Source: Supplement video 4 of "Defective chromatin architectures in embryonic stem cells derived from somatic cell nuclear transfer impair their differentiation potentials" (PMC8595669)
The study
The authors derive mouse embryonic stem cell lines from blastocysts made either by fertilization (lines F35, F40) or by injecting cumulus cell nuclei into enucleated oocytes (nuclear transfer lines NT5, NT6). They compare chromatin accessibility, 3D genome organization and differentiation between the two kinds of line.

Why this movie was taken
Lines of both kinds were differentiated as embryoid bodies (EBs), and day 10 EBs were filmed live. Spontaneously contracting cells, which are cardiomyocytes developed from mesoderm, can appear in EBs after 7-12 days of differentiation, so EBs were scored for beating. This movie shows the NT6 line at day 10, with no gene overexpression described. It is a single transmitted-light view; no fluorescent marker is mentioned. The frame interval and duration are not given, and no clock is printed. The scale bar is labelled 100 pixels (in Chinese), so the physical scale is unknown.

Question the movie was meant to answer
Is there any spontaneous movement in this day 10 EB, and if so, where and with what rhythm?

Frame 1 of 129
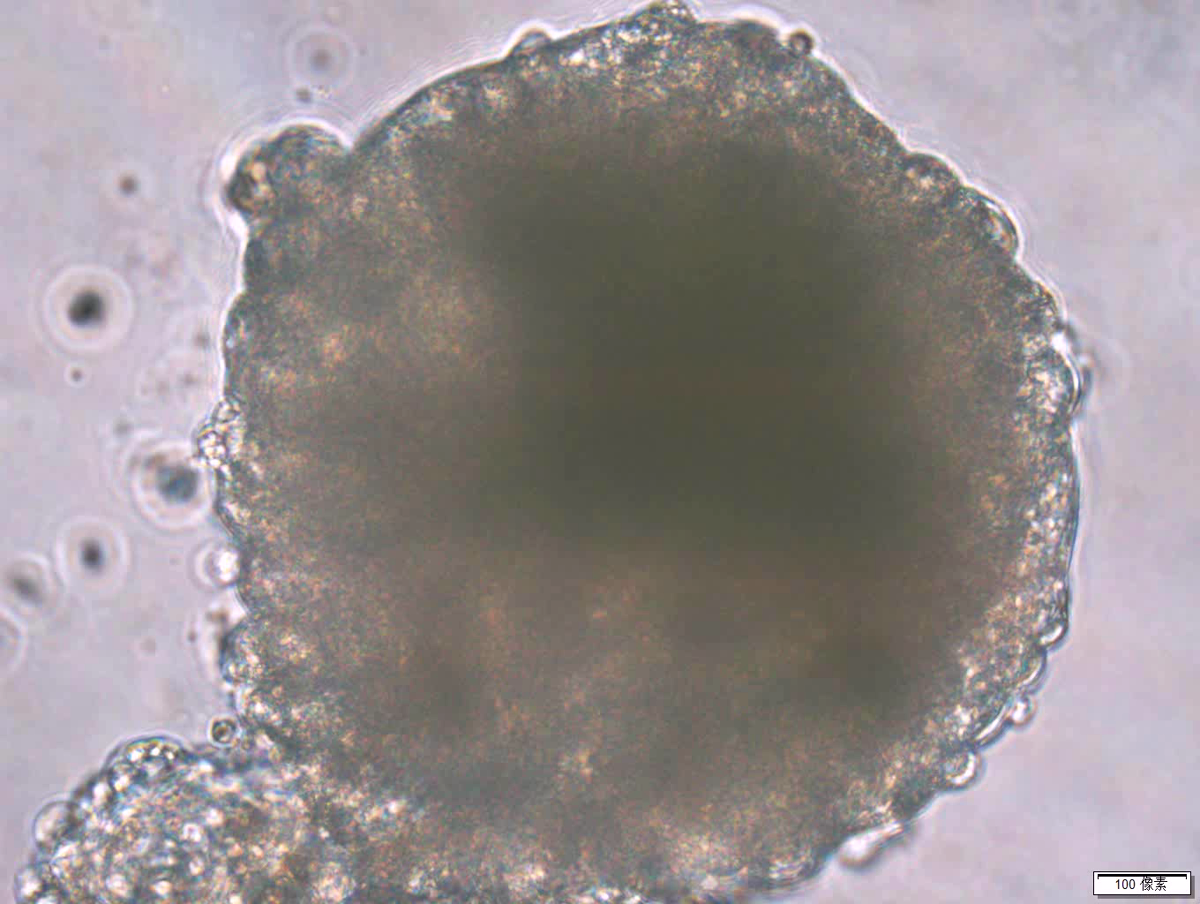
This is an embryoid body grown from NT6, an embryonic stem cell line whose genome came from a cumulus cell nucleus. Once stem cells aggregate and leave pluripotency, they form derivatives of the three germ layers, and some of the mesoderm can become cardiomyocytes. Those early cardiomyocytes typically depolarize on their own. Calcium entry and release from internal stores then make their sarcomeres shorten, and gap junctions spread the excitation so that a patch beats together and tugs on its passive neighbours. The movie asks whether NT6 cells have built such a working patch by day 10, a functional test of mesodermal differentiation after nuclear transfer.

At this moment the body is a large, compact aggregate. Its centre transmits little light because the tissue is thick and dense; cell death in a poorly oxygenated core is possible, but transmitted light cannot show it. The thinner rim resolves into packed cells under a mostly smooth, continuous margin, perhaps an endoderm-like covering layer. Rounded cells and small buds protrude from it, a looser, granular lobe adjoins the main mass, and detached cells or debris lie in the medium nearby. No cardiomyocytes can be recognized by shape, and a single frame cannot reveal contraction, so beating remains untested.

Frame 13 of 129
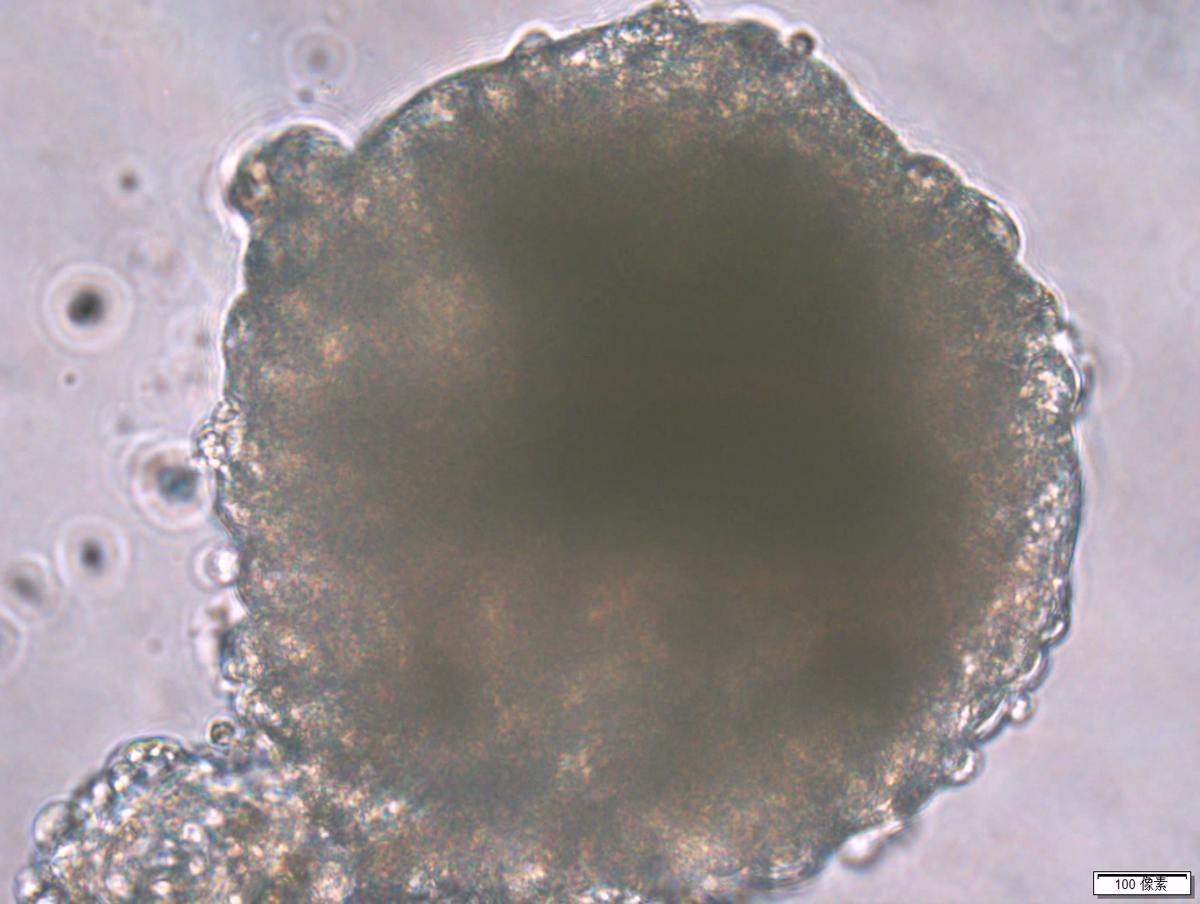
The embryoid body is now moving on its own, which suggests that NT6 cells have built a contractile patch. On the side away from the loose granular lobe, the widest part of the flank bulges slightly outward while the buds further down are drawn up and inward, by only about half a percent of the body's width. This starts at frame 4, peaks at frame 5 and has nearly relaxed by frame 7. It has begun again by frame 10 and peaks at frame 13, giving two similar events about eight frames apart. The opposite margin barely moves, so stage drift or fluid flow cannot easily explain it.

Contracting cells shorten and pull on the tissue around them, and because the body is a nearly incompressible, elastic mass, one part bulges as another is drawn in. The rim between the bulging part and the lower buds is squeezed, so the pullers, probably cardiomyocytes, may lie there or just beneath it. The recoil by frame 7 fits calcium removal and sarcomere relaxation. Two events only hint at a rhythm, and without a frame interval the rate is unknown.

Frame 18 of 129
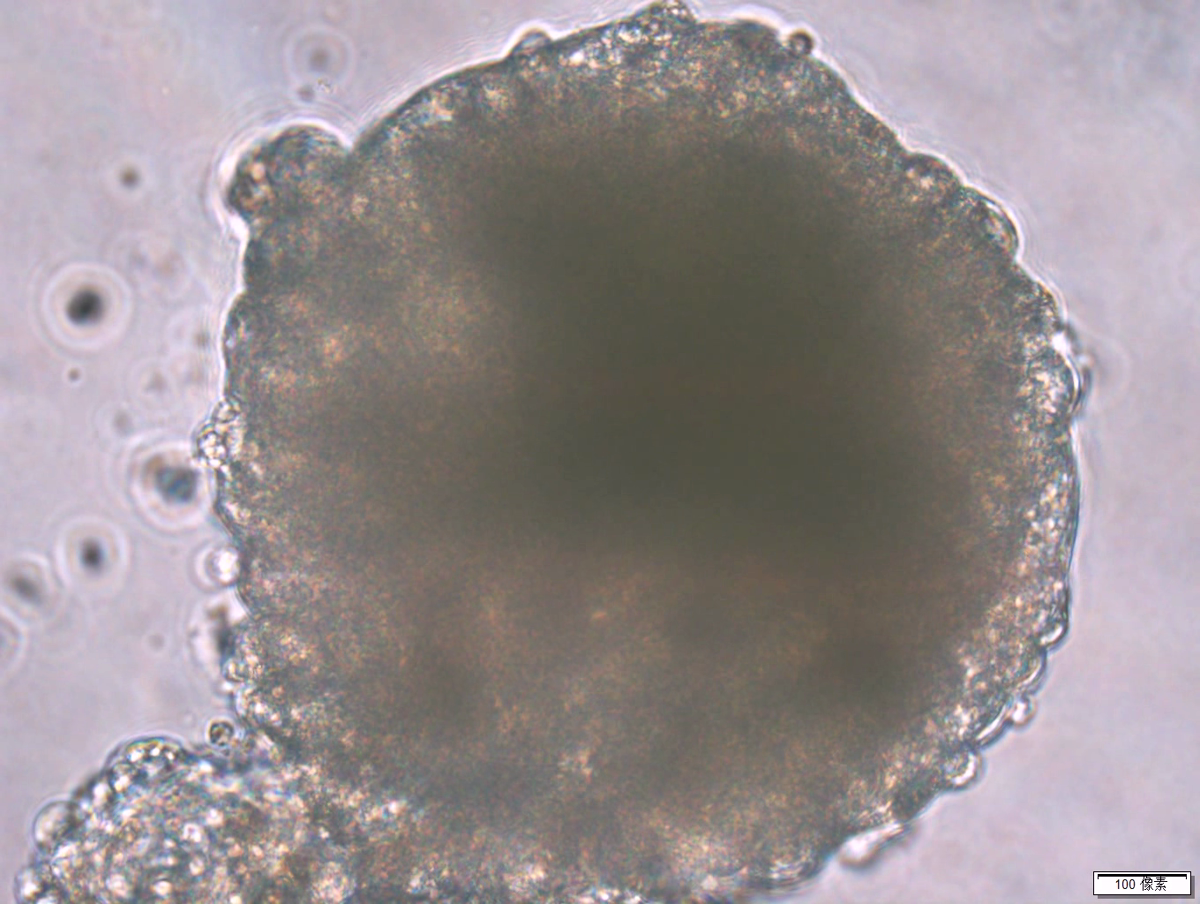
The contractile tissue is relaxing and then resting. The flank that bulged at frame 13 settles slightly inward, and the buds further down that had been drawn in move back out. Most of this recoil is over within one or two frames, and the margin then stays nearly still through frame 18, with no new pull. The opposite margin again barely moves.

A quick return followed by a pause fits a twitch better than slow tissue remodelling or drift. If these are cardiomyocytes, they are probably pumping calcium back into the sarcoplasmic reticulum and out of the cell, so that myosin lets go of actin and the stretched neighbouring tissue springs back. In early cardiomyocytes, the pause between beats is when pacemaker currents slowly bring the membrane back to threshold. That part is inferred, since nothing here reports voltage or calcium. If the eight-frame spacing is a true rhythm, the next contraction should come near frame 21.

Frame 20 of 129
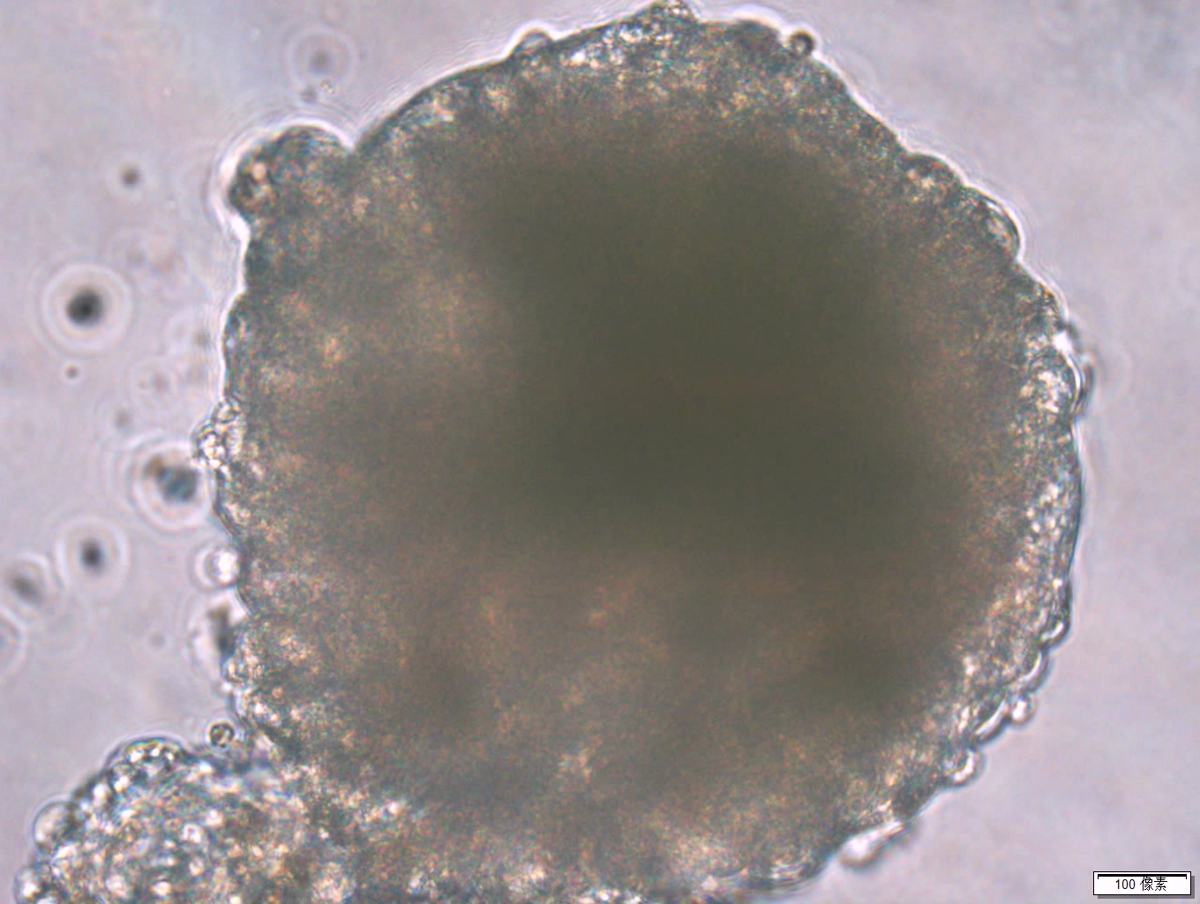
The contractile tissue has started a third pull after its rest, so the repeat expected near frame 21 has arrived about on time. Through frame 19 the flank stays in its relaxed position. By frame 20 its widest part bulges outward as far as in the earlier pulls, the buds further down are already drawn up and inward, and the margin on the opposite side stays in place. The patch is therefore near the height of its contraction.

The abrupt start after a still phase suggests that many cells are triggered together. If they are cardiomyocytes, a pacemaker cell probably reached threshold, and gap junctions carried the action potential across the patch. The bulging cells may be passive, pushed out as contracting cells shorten elsewhere. Three similar events, roughly seven to eight frames apart, strengthen the case for a rhythm and for one repeatedly active site, though their force and cell type remain unmeasured.

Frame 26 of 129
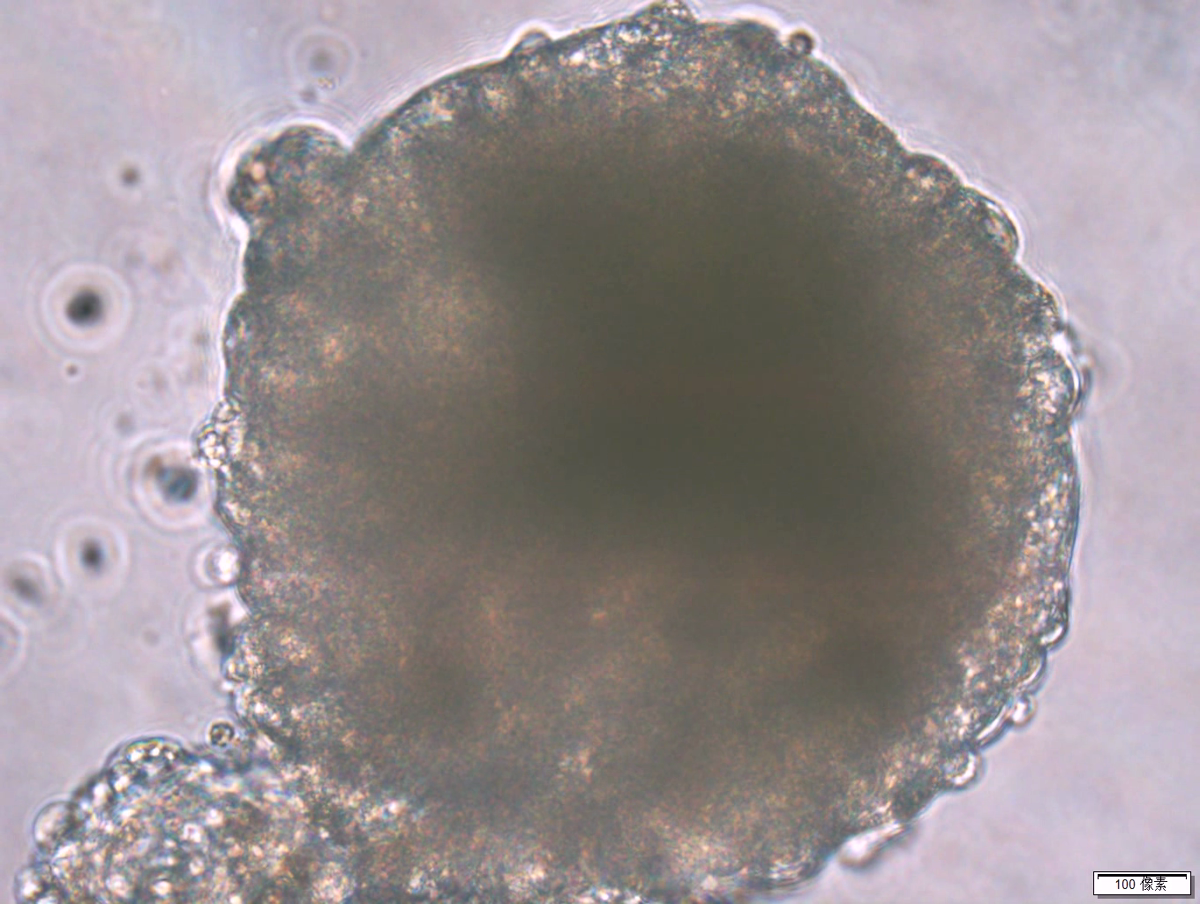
The contractile tissue has finished its third pull and is resting again. The recording holds one contracted image over frames 20 to 22, so the peak is not resolved in time. At frame 23 the lower buds are still fully drawn in while the widest part of the flank has already begun to sink back. By frame 24 both have recovered most of the way, by frame 25 they are close to rest, and by frame 26 they are still. The opposite margin hardly moves.

The bulge lets go slightly before the lower buds do, so relaxation is probably not simultaneous across the patch, or the passive tissue recoils at different speeds. The tissue returns to nearly the same shape each time: shortening cells deform it reversibly. If the pullers are cardiomyocytes, calcium has probably been cleared enough for their sarcomeres to let go, and this pause would be their diastole. Short pulls separated by longer rests argue against a sustained contraction. At the earlier spacing of seven to eight frames, the next pull is due around frames 27 to 29.

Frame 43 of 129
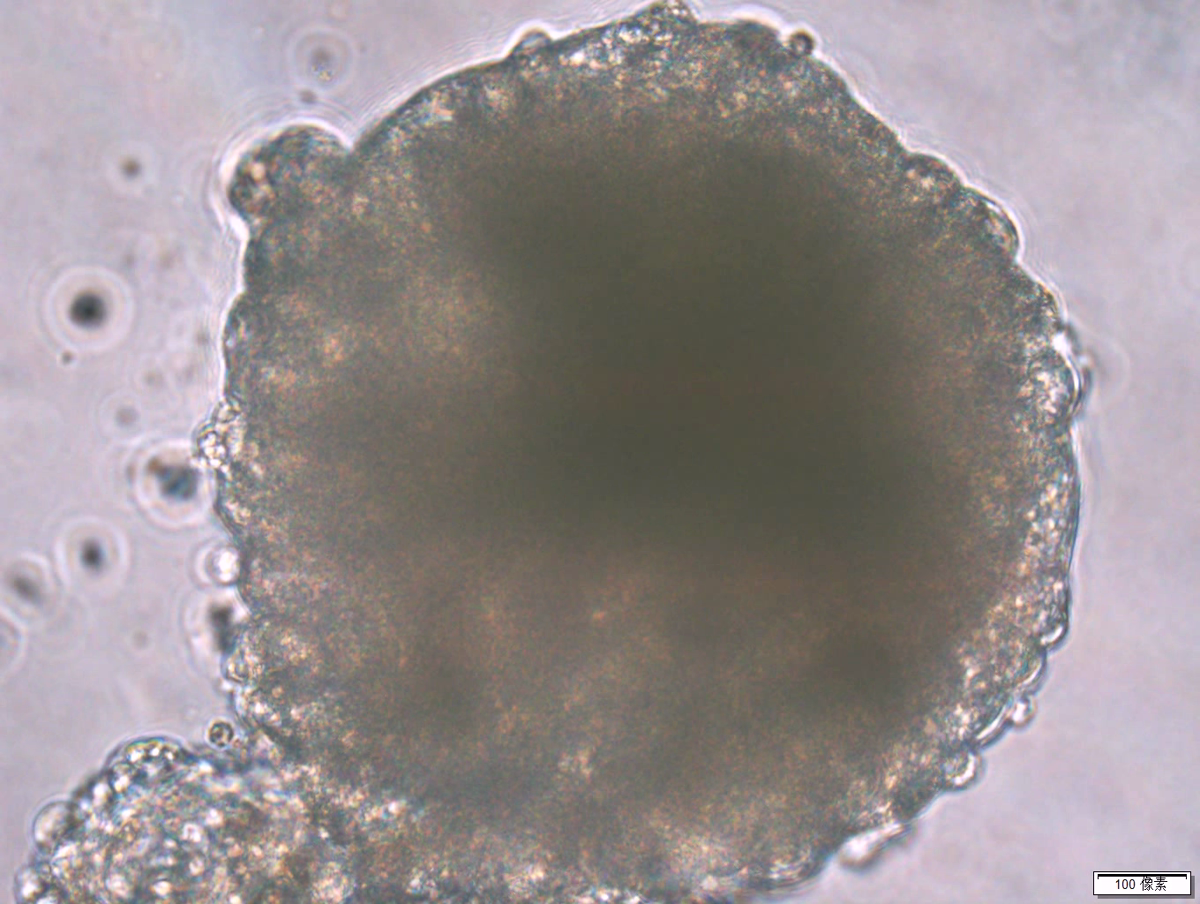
The contractile tissue pulls twice more in this interval and is at rest by frame 43. The flank is relaxed at frame 29, but at frame 30 its widest part bulges and the buds further down are drawn up and inward, much as before; by frame 33 most of this has recoiled. The tissue then rests through frame 39. At frames 40 to 42 the same parts are displaced by about a quarter of the usual amount and settle afterwards, which fits the tail of a pull whose peak was not recorded. The recording holds one image over frames 30 to 32 and another over 40 to 42, so these two pulls are timed only roughly.

The interval is now about ten frames, slightly longer than between the first three pulls, but each pull strains the same flank and lets it return. If the pullers are cardiomyocytes, a pacemaker site is probably firing repeatedly and recruiting the same coupled cells. In embryonic heart cells, calcium release from the sarcoplasmic reticulum is a major part of that pacemaking (PMC5789715); nothing here reports voltage or calcium. If ten frames holds, the next pull is due near frame 50.

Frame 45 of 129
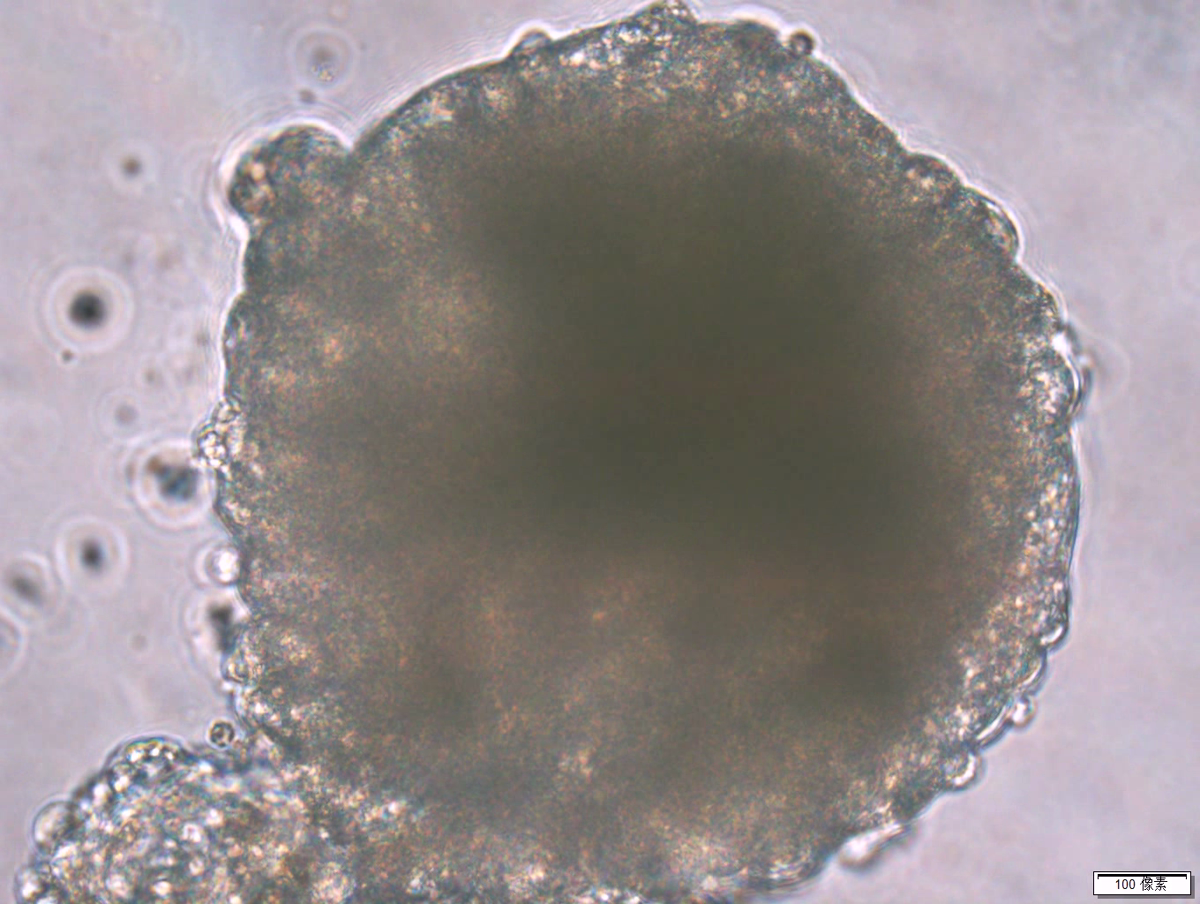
The contractile tissue stays at rest. Across three consecutive frames the flank that bulged earlier keeps its relaxed outline, the buds further down stay out after the last slight settling from the previous pull, and the side next to the granular lobe holds its shape too, down to the individual rounded cells on its surface. The only other displacement, a very slight one in a detached clump just off that margin, does not count as a pull.

This quiet is what a pause between beats should look like, since the last pull ended only a few frames ago. If the pullers are cardiomyocytes, they are probably between action potentials, with low cytosolic calcium.

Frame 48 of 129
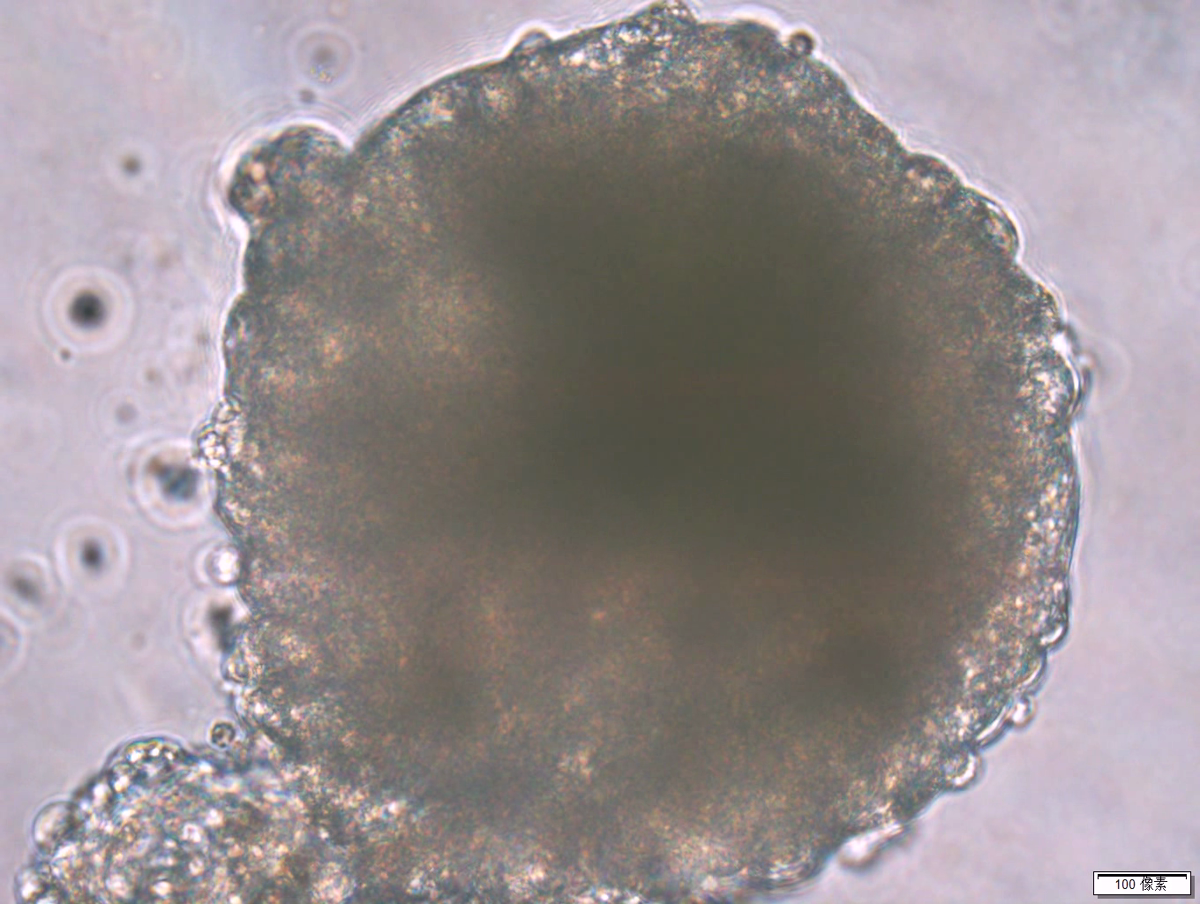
The contractile tissue remains at rest. Through every frame from 45 to 48 the flank that bulged earlier keeps its relaxed outline, the buds further down stay out, and the surface cells facing the medium hold their positions. A small free particle nearby shifts very slightly, which fits drift in the fluid rather than a pull from the body.

Together with the previous stretch, this makes six consecutive quiet frames. That is within the pause expected after a pull near frame 40, so it shows no slowing or failure of the rhythm. If the pullers are cardiomyocytes, their sarcomeres are probably relaxed while the pacemaker cells drift back toward threshold. At an interval of about ten frames, the next pull should come near frame 50.

